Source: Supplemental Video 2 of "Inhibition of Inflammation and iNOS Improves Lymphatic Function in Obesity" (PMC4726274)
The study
The authors feed mice normal chow or a high fat diet and test whether inflammation around lymphatic vessels affects lymphatic function, using topical tacrolimus (an anti-T cell drug) or an iNOS inhibitor.

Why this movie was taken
It is one of four representative videos (lean or obese, control or tacrolimus). By file order and legend, this is the lean, tacrolimus-treated animal: a male C57BL/6NTac mouse with 0.1% tacrolimus put on the hindlimb skin twice daily for 14 days. Near-infrared lymphangiography under isoflurane anaesthesia: indocyanine green (ICG), a dye bound by albumin and taken up by lymphatic vessels, was injected intradermally in the right distal hind paw; imaging began 20 min later. The injection site is at top right. Grayscale, brighter means more ICG signal; fluctuations in a vessel are used to count contractions. One image every 8 s for 30 min; only the final 20 min were quantified, because positioning the animal stimulates the lymphatics. No scale given.

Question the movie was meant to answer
How often do the hindlimb collecting lymphatics contract in a lean mouse given topical tacrolimus?

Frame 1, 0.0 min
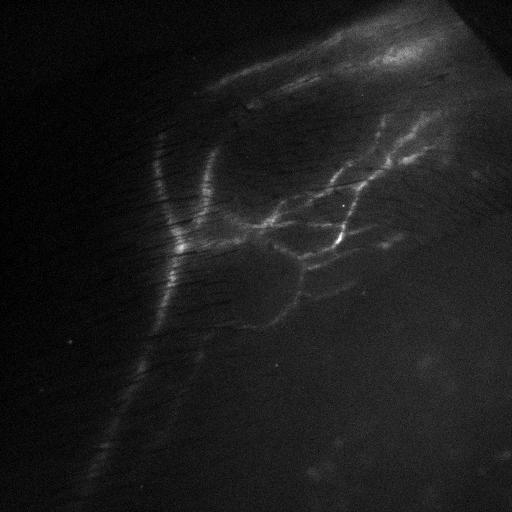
The hindlimb lymphatics have already taken up ICG from the paw and are carrying it up the leg, 20 minutes after injection. Initial lymphatics normally absorb interstitial fluid and albumin, here with bound dye, and pass them to collecting vessels. Collectors are chains of valved segments, the lymphangions, whose muscle cells fire pacemaker-driven action potentials, admit calcium and squeeze lymph forward. Endothelial nitric oxide helps each segment relax and refill. In other work, iNOS-expressing inflammatory cells around the vessel swamp that local signal and weaken pumping. Tacrolimus blocks calcineurin and so T cell activation; in this lean animal, which probably has little perilymphatic inflammation, it tests whether the drug alters pumping by itself.

A branching network of finer vessels leads from the paw side and meets two larger vessels near a bright junction, from which one main collector continues away from the injection site, fading with distance. The two larger vessels each curve toward a band of dye along the limb's edge, so they are probably further inflow routes from the paw, although the stretch between is too faint to trace. Bright stretches at the junction and in one network branch may be lymph-filled segments, though vessel depth could also explain them, and the fine dark cross-stripes are probably hair shadows rather than valves. Contraction cannot be judged from one frame, and recent handling may still be stimulating the vessels.

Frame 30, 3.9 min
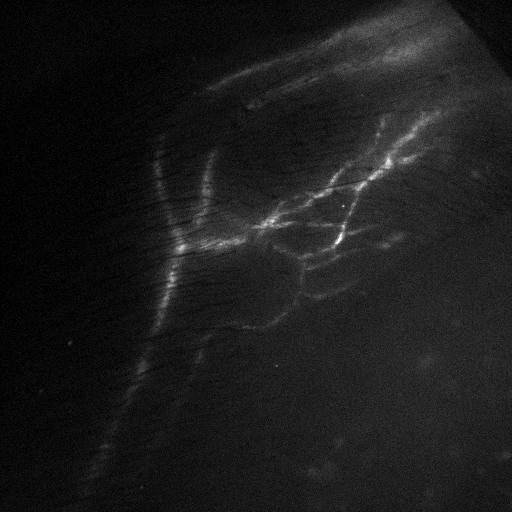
The main collector is already beating, and at 3.1 minutes it empties most of the way. The junction and the near part of the collector dim together at about 0.5, 1.9, 2.5, 3.1 and 3.6 minutes and regain dye within 8 to 24 seconds. At 3.1 they lose roughly three quarters of their ICG in one 8-second step, while the stretch farther up the leg gains a little. Because the inner vessel brightens at the same moment, a general change in illumination or dye supply is unlikely. Local emptying and filling fits better, probably from lymphangion muscle contracting and then relaxing to refill while valves limit backflow, though passive inflow could contribute.

The vessel linking the network to the junction and the trunk nearest the paw also swing from one image to the next, partly on their own timing, so several segments probably pump separately. The bright bend within the network stays bright throughout, so vessel depth or a lasting pool of lymph explains it better than a passing bolus.

One image every 8 seconds can skip a brief contraction, and the vessels are still in the early period when handling may stimulate them, so no rate or tacrolimus effect can be inferred yet.

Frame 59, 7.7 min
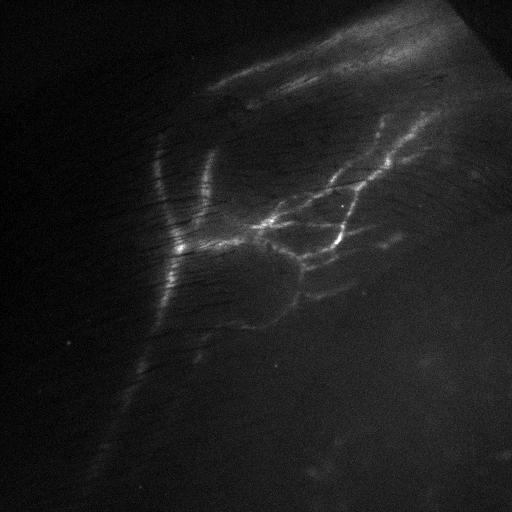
The main collector, its junction and the outer vessel now empty and refill as a unit, in a regular run that strengthens the case for active lymphangion pumping. From 5.9 minutes the junction and near collector drain at 5.9, 6.3, 6.7, 7.1 and 7.5, about every 24 seconds, usually regaining much of their dye in the next one or two 8-second images. Earlier in the interval the dips are shallower and less regular. The inner vessel brightens at the deep emptyings instead of dimming, so a change in illumination or focus is unlikely. Muscle in these connected segments is probably contracting together, perhaps coupled through gap junctions, as connexin45 couples lymphatic muscle in other mouse collectors [PMC7600536].

While the junction is drained, the collector farther up the leg holds more lymph, and by 7.7 minutes its far end is fainter as the junction refills. This fits forward ejection, with valves probably limiting return. The lower network branch fluctuates on separate timing.

The inner vessel's resting brightness also rises, by about a third, so more dye-laden lymph is probably arriving along it. Each emptying usually occupies a single image, so others may fall between images, and this run precedes the quantified period.

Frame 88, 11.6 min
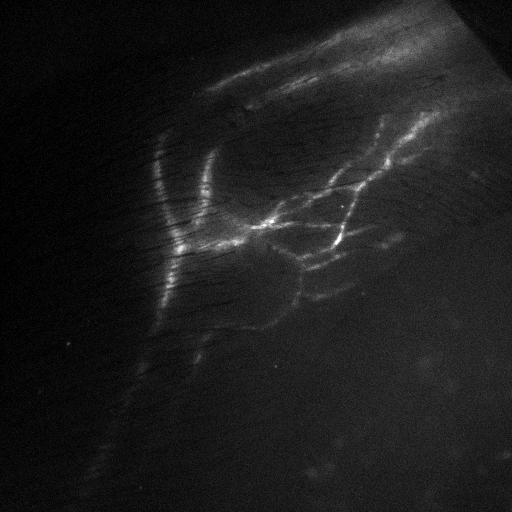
The main collector keeps cycling through emptying, forward transfer and refilling, and the cycle continues past 10 minutes into the quantified period. The junction, outer vessel and near collector drain together at about 7.9, 8.4, 8.8 and 9.2 minutes, 24 to 32 seconds apart, usually regaining most of their dye within 8 to 16 seconds. At 9.2 and 9.6 ICG extends farther up the leg while the junction is dim. The near segment then stays full for about half a minute, from 9.9 to 10.4, before a deep emptying at 10.5. By 11.6 the junction is full and the far collector faint. This alternation strengthens the case for muscle contraction driving lymph forward past valves, then relaxing to admit the next volume. The pause could be real or could hide a beat between images.

Two slower changes run underneath. The inner vessel continues to brighten, so that route is probably delivering more lymph. A short tributary that meets the top of the lower loop fills over several minutes and is brightest near 11.3. Its gradual filling, unlike the collector's quick beats, looks more like passive inflow than pumping.

Pumping therefore persists under tacrolimus and without recent handling, but this does not show a drug effect.

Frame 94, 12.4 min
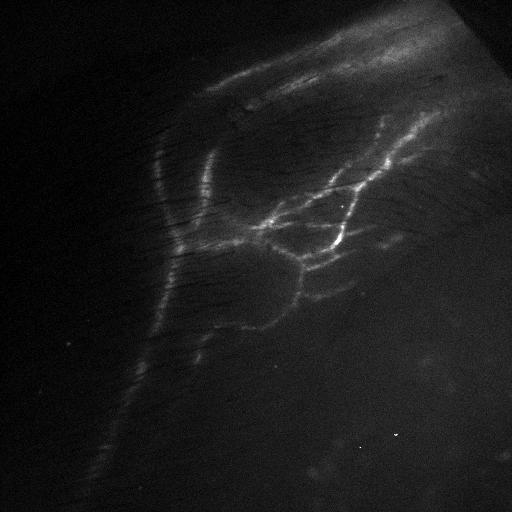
The main collector completes a pump cycle and begins emptying again, with the order of events clear. Within about 8 seconds of 11.6, ICG reaches much farther up the leg while the link to the junction dims. By 11.9 the junction and the start of the collector have drained, and by 12.0 they have refilled. Lymph then extends up the leg again by 12.3, and at 12.4 the near segment is dim while the far part still holds dye. This sequence supports contraction ejecting lymph past valves, followed by rapid relaxation and refilling.

The two drained states are about 32 seconds apart, a little longer than the 24 seconds of the steadiest earlier run, so the beat is probably not strictly regular.

The branch toward the lower loop stays filled through the collector's next cycle, which fits separately timed filling. None of this shows a tacrolimus effect without the untreated lean animal.

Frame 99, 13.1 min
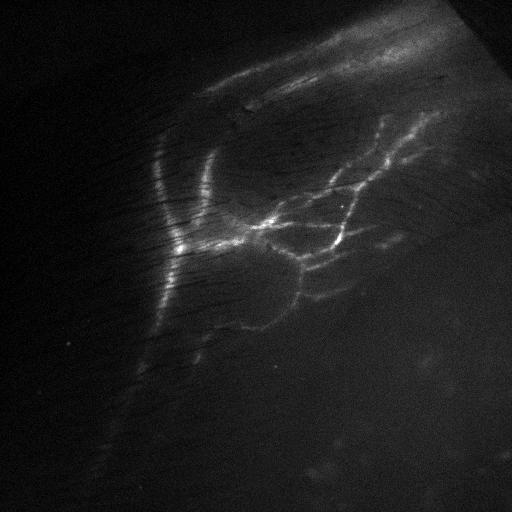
The main collector runs through another pump cycle, but with a shallower emptying than before. From 12.4 to 12.7 minutes the junction and the start of the collector refill as ICG fades farther up the leg. At 12.8 the near segment dims only partly while the far collector fills again, and by 13.1 the junction is at its brightest in this close series and the far part is faint. The near segment's lows at 12.4 and 12.8 are about 24 seconds apart, after a previous interval of about 32, while the far collector's fillings at 12.3 and 12.8 are still about 32 seconds apart, so timing and ejected volume probably vary from beat to beat. With one view every 8 seconds, brief contractions could still be missed.

The paw-side trunk and upper network branch lose ICG by 13.1 as the hub and its link to the junction gain it, which fits lymph moving forward to prime the next beat, though active pumping and passive flow look alike here. A second path between the hub and inner vessel shows clearly at 12.7, suggesting that lymph has more than one route through the junction.

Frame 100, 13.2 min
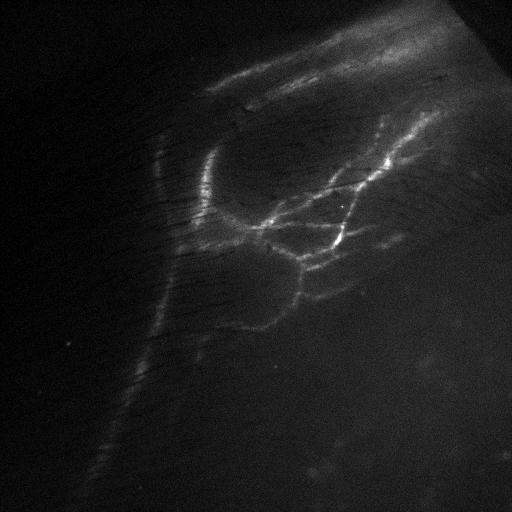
The main collector contracts again, and this beat is deep. Within one 8-second step the junction, outer vessel, link and start of the collector lose most of their ICG, while the collector farther up the leg, faint at 13.1 minutes, fills. Lymph has therefore moved forward, probably because muscle in these connected segments fired together and valves limited backflow. The stroke followed the fullest junction seen in this close series. Stretch from greater filling is known to strengthen lymphatic contraction, but one beat cannot show that here. It comes about 24 seconds after the shallower emptying at 12.8, so the recent interval is similar while the ejected volume differs.

The inner vessel brightens as its neighbour drains, and its path to the hub is clear again, so some lymph may be diverted there. The paw-side trunk also regains ICG as the hub dims slightly, which fits upstream refilling out of phase with the collector, whether by active pumping or passive inflow.

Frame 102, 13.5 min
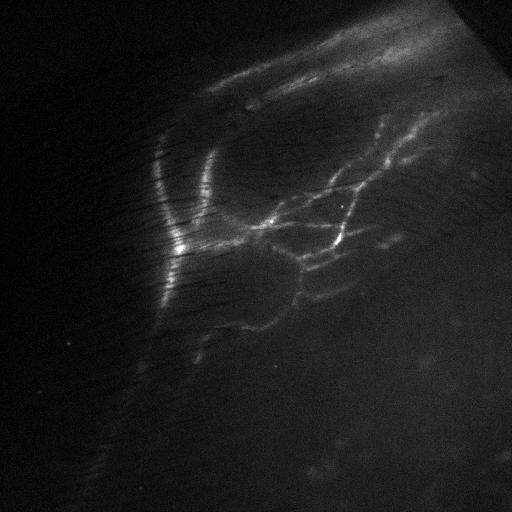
The main collector relaxes and refills after its deep stroke, taking about 16 seconds to become full again. By 13.3 minutes the junction, outer vessel, link and start of the collector have regained part of their ICG while the stretch farther up the leg still holds some. By 13.5 the near segment is bright and the far collector has faded, so that lymph has probably moved on. The filled part now ends quite sharply, at the same place as when it was full at 11.6 and 13.1. A recurring edge suggests a fixed boundary between lymphangions, perhaps a valve, though no valve is resolved.

The path from the hub to the inner vessel is fainter than at 13.2, but it was as clear at 13.1 with the junction full, so its brightness does not simply follow the junction's contraction.

The paw-side trunk stays full at 13.3, then dims by 13.5, about 24 seconds after its last emptying and again as the junction is full. That repeat supports upstream vessels priming the collector out of phase, but active and passive flow still look alike.

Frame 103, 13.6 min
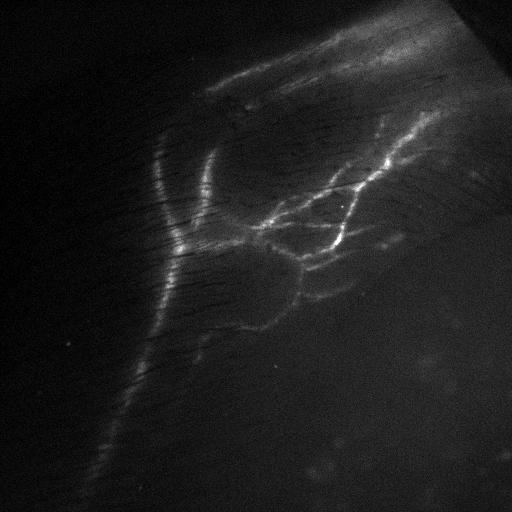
The main collector starts its next beat, again sending lymph up the leg. Within 8 seconds the junction, outer vessel and link lose part of their ICG, while the far collector fills into one continuous column. Dye now crosses the point where the filled part ended sharply at 13.5, just as it crossed the same point at 11.7, so that edge is probably a fixed valve or the border of a separately contracting lymphangion.

The near collector keeps much of its lymph. This may be a shallow stroke like that at 12.8 minutes, or a deeper one caught midway. The inner vessel and its path to the hub barely change, so any diversion may need a fuller contraction.

Far fillings at 12.8, 13.2 and 13.6 are about 24 seconds apart, roughly 2.5 per minute over this short stretch, although a faster beat sampled every 8 seconds could give the same spacing. The paw-side trunk and upper network branch refill as the junction empties, repeating the out-of-phase pattern, though passive inflow remains possible.

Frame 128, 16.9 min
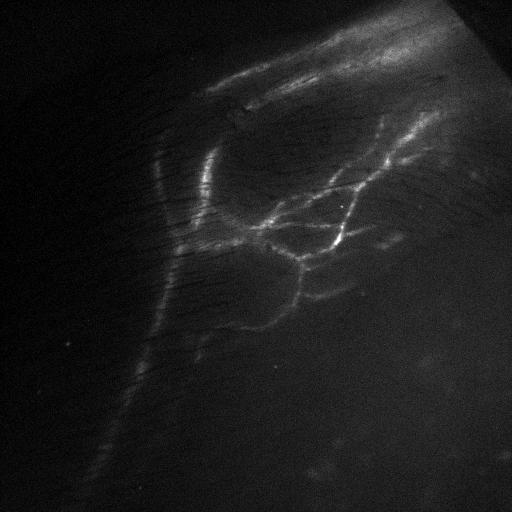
The main collector pumps throughout this interval, at less even spacing than before. The junction and near collector empty at about 13.9, 14.3, 14.8, 15.5, 16.3, 16.5 and 16.9 minutes, 16 to 48 seconds apart. The strokes at 14.3, 15.5 and 16.9 are deep, and at 15.5 the collector farther up the leg fills as the near part drains. This again fits muscle contraction ejecting lymph forward, with a variable interval and volume, though contractions between images could make the spacing look longer than it is.

The inner vessel keeps gaining dye overall and brightens further at 15.5 and 16.5 as the junction drains. At 16.5 its path to the hub is also clear, but that path shows at 15.9 with the junction still full, so it does not carry lymph only during contraction. The outer vessel is full at 16.5 while the junction is partly emptied, an early sign that it can beat out of step with its neighbour.

The short tributary at the top of the lower loop stays bright until about 15 minutes and then loses more than half its ICG. The loop does not clearly gain that dye, so it probably leaves as fast as it arrives, or inflow to the tributary has fallen.

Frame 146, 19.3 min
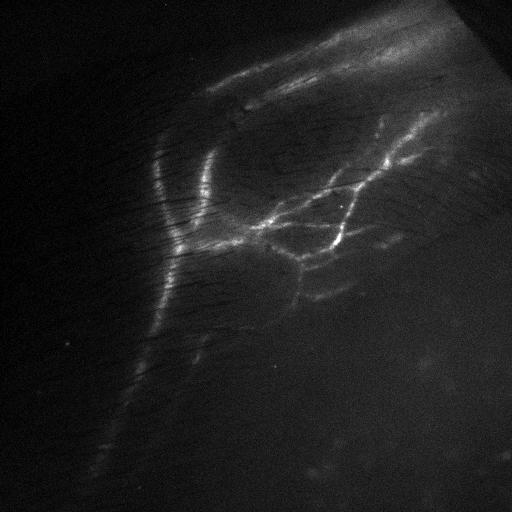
The main collector first returns to a 24-second beat and then slows. After the emptying at 16.9 minutes, the junction and near collector refill by 17.2, empty again at 17.3, refill and empty at 17.7. Apart from a shallow dip near 18.0, the next clear emptying is at 18.5 to 18.7, and the near segment is then full from 18.8 to 19.3. At 18.5 lymph fills the far collector, which then fades by 18.8 as the junction refills, again fitting ejection followed by relaxation. The interval varies from beat to beat, or some beats fall between images.

The inner vessel is brighter at the drained moments of 17.7 and 18.5 and dimmer once the junction is full, which supports lymph shifting there during contraction, although back-pressure could also fill it. At 19.1 the link to the junction empties while the junction stays fairly full, so adjoining segments need not contract together.

The lower loop swings between images without a lasting change beyond a slow loss of dye. Its upper tributary briefly regains ICG near 18.5 to 19.3, with the dye spreading toward the loop over tens of seconds, slower than the collector's beats and probably passive.

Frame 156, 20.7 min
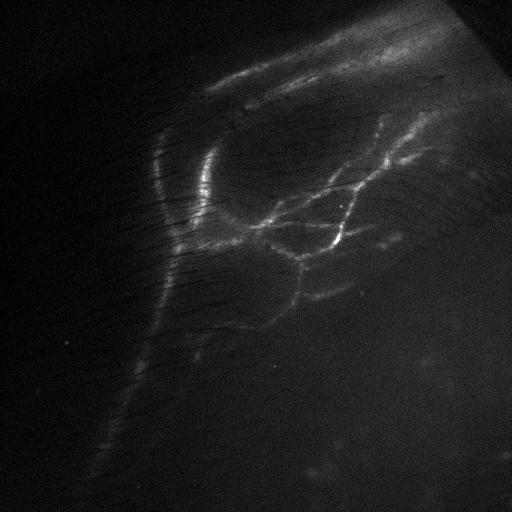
The main collector settles into an even beat, emptying at 19.5, 19.9, 20.3 and 20.7 minutes, each about 24 seconds after the last. This shows that contraction persists well into the quantified period and that the faster rhythm has returned. ICG fades from the far collector by 19.7 as the junction brightens, then extends up the leg again at about 19.9 to 20.0. The last two strokes are shallower than the first two and the junction refills less fully between them, so filling may be limiting the volume ejected, though sampling each beat at a slightly different phase would look similar.

The inner vessel is brighter at all four lows than in most of the images between them, which supports diversion or back-pressure during ejection. The outer vessel drains at the first two lows but only partly at the last two, so it is no longer tightly tied to the junction.

The lower loop brightens and dims between successive images and stays faint on average, and its upper tributary fades again. Local pumping or passive flow could explain the loop's quick changes.

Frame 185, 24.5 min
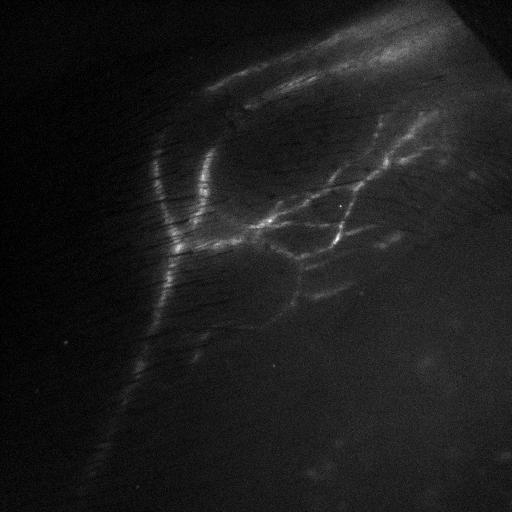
The main collector keeps ejecting and refilling at 24.5 minutes, with no sign of lasting failure, but its neighbouring segments often beat out of step. At 21.1 the near collector is partly drained while the junction is full, and 8 seconds later the junction has emptied and the near part has refilled; the outer vessel reaches its low one image later still. Combined emptyings follow at 21.9, 22.3 and 23.2, with lesser ones near 23.9 and 24.3. At 22.0 the near and far parts form one bright column, and at 22.7 the junction and outer vessel are full while the near collector is low. By 24.5 the junction has refilled. Adjacent lymphangions therefore seem able to contract separately as well as together, perhaps because their coupling or filling varies.

The inner vessel is bright when the junction and link are drained, whether the outer vessel is empty, as at 23.2, or still full, as at 21.9. This fits diversion or back-pressure arising at the junction.

The short tributary at the top of the loop regains some ICG from 22.7 to about 24.3, repeating its slow earlier filling, while the loop itself fluctuates from image to image and grows fainter. Slow inflow to the tributary thus continues, probably passively.

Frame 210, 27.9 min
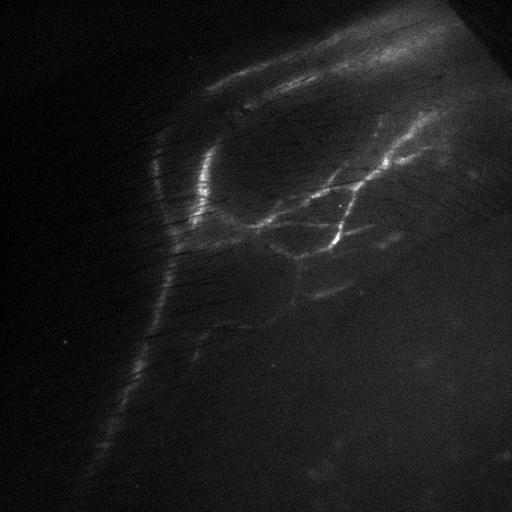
The main collector is still pumping close to the end of the recording, and 27.9 minutes catches another deep ejection. The junction and near collector also empty at about 24.7, 25.2 to 25.3, 26.0, 26.5 and 27.5, with the deepest near-segment low at 26.5. Most of these are 24 to 56 seconds apart, so the beat is slower or more often missed than in the 24-second run around 20 minutes. Lymph reaches the far collector strongly at 26.1, just after the junction's low at 26.0, which fits forward ejection. At 27.9 the link has drained too while the stretch beyond the near collector holds dye.

The outer vessel is full at 24.7 while the junction is drained, and drained at 26.5 along with it, so the two contract together only part of the time. The inner vessel is bright at the 27.9 low, again fitting diversion or back-pressure.

The loop's upper limb nearly empties by 25.9 to 26.1 and partly refills by 27.5, on top of quicker image-to-image changes. Its upper tributary has faded, so less lymph is probably entering from that side; local pumping or irregular passive inflow could explain the rest.

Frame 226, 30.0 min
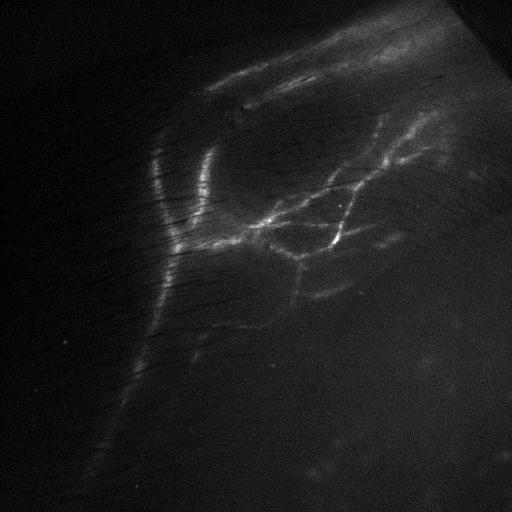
The main collector pumps to the end of the recording, finishing partly refilled. After the low at 27.9 minutes the near segment empties again at about 28.5, 29.1 and 29.7. The last is deep, with the link also drained and the inner and outer vessels both full. At 28.9 the link has emptied while the far column holds lymph, and by 30.0 the junction and near collector have regained dye with little left far up the leg. This repeated alternation fits muscle contraction ejecting lymph past valves, then relaxation. The inner vessel is again brightest when the link and junction are low, consistent with diversion or back-pressure. The lower loop stays faint, with small fluctuations only.

Pumping therefore persists in this lean, tacrolimus-treated mouse. Over the final 20 minutes the junction and near collector show roughly 33 to 37 emptyings, about 1.6 to 1.8 per minute, with steadier runs at 2.5. Because a deep emptying usually lasts only one image, beats can be missed between images, so this is probably a minimum, and a drug effect requires untreated lean mice.

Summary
Hindlimb lymphatics take up interstitial fluid and albumin, carrying ICG here, and pass it to collectors. In other work, collector muscle contracts in pacemaker-driven beats, valves limit backflow, and endothelial nitric oxide aids relaxation and refilling.

ICG already filled a route from paw to leg at 0 min. The junction and near collector then emptied and refilled throughout the recording, usually draining within one 8 s image and recovering in 8 to 24 s, while the far collector tended to fill as they drained. Strokes varied in depth (shallow at 12.8, deep at 13.2). Opposite changes in neighbouring segments favour active pumping over a change in illumination. The outer vessel drained with the junction until about 16 min, then increasingly out of step. The inner vessel roughly doubled in brightness between about 4 and 18 min, as the dye band on its paw side also brightened, so a second inflow route probably carried more lymph. At 30.0 the near collector was only partly refilled. The lower loop fluctuated quickly and grew faint, while its upper tributary filled slowly.

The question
Partly answered. In the final 20 minutes the junction and near collector emptied about 33 to 37 times, or 1.6 to 1.8 per minute, depending on how deep a dip is counted. Steady runs came every 24 s (5.9 to 7.5, 16.9 to 17.7, 19.5 to 20.7), or 2.5 per minute, and 24 s intervals were commoner than chance would give. Nearly all deep emptyings occupied a single image, so beats were probably missed and the count is likely a minimum. Beats less than 16 s apart would be misread; a 12 s beat would look like 24 s, and random ordering of the same images gives a similar total. Vessels also differ: the paw-side band leading toward the inner vessel emptied about once per minute. In the untreated lean companion recording the main vessel emptied about 13 times in 20 minutes, but one animal each, with different vessels in view, cannot show a tacrolimus effect. In another study, tacrolimus did not change contraction in mice without lymphatic injury [PMC5309859].

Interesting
1. The inner vessel brightened as the junction and link drained, throughout the movie (13.2, 18.0, 29.7). The exchange is fairly certain, the cause isn't: lymph may be diverted, or a contracted junction may hold back inflow from the paw. The faint path between hub and inner vessel did not follow the junction's beat. Faster imaging with tracked dye boluses, or briefly compressing one vessel, could separate these.

2. The filled near collector ended at the same sharp edge again and again (11.6, 13.1, 13.5), and the stretches on either side emptied on nearly unrelated timing. A fixed lymphangion boundary is well supported; a valve there is likely but unresolved. Intravital microscopy of Prox1-reporter valves with muscle calcium imaging could tell.

3. The tributary at the top of the lower loop filled over minutes (brightest from 11 to 15 min, weaker returns near 19 and 24), while the loop changed from image to image. Separate timing is fairly certain; passive inflow to one and pumping in the other is a guess. Comparing muscle calcium with dye flow, and blocking contraction locally, would test it.

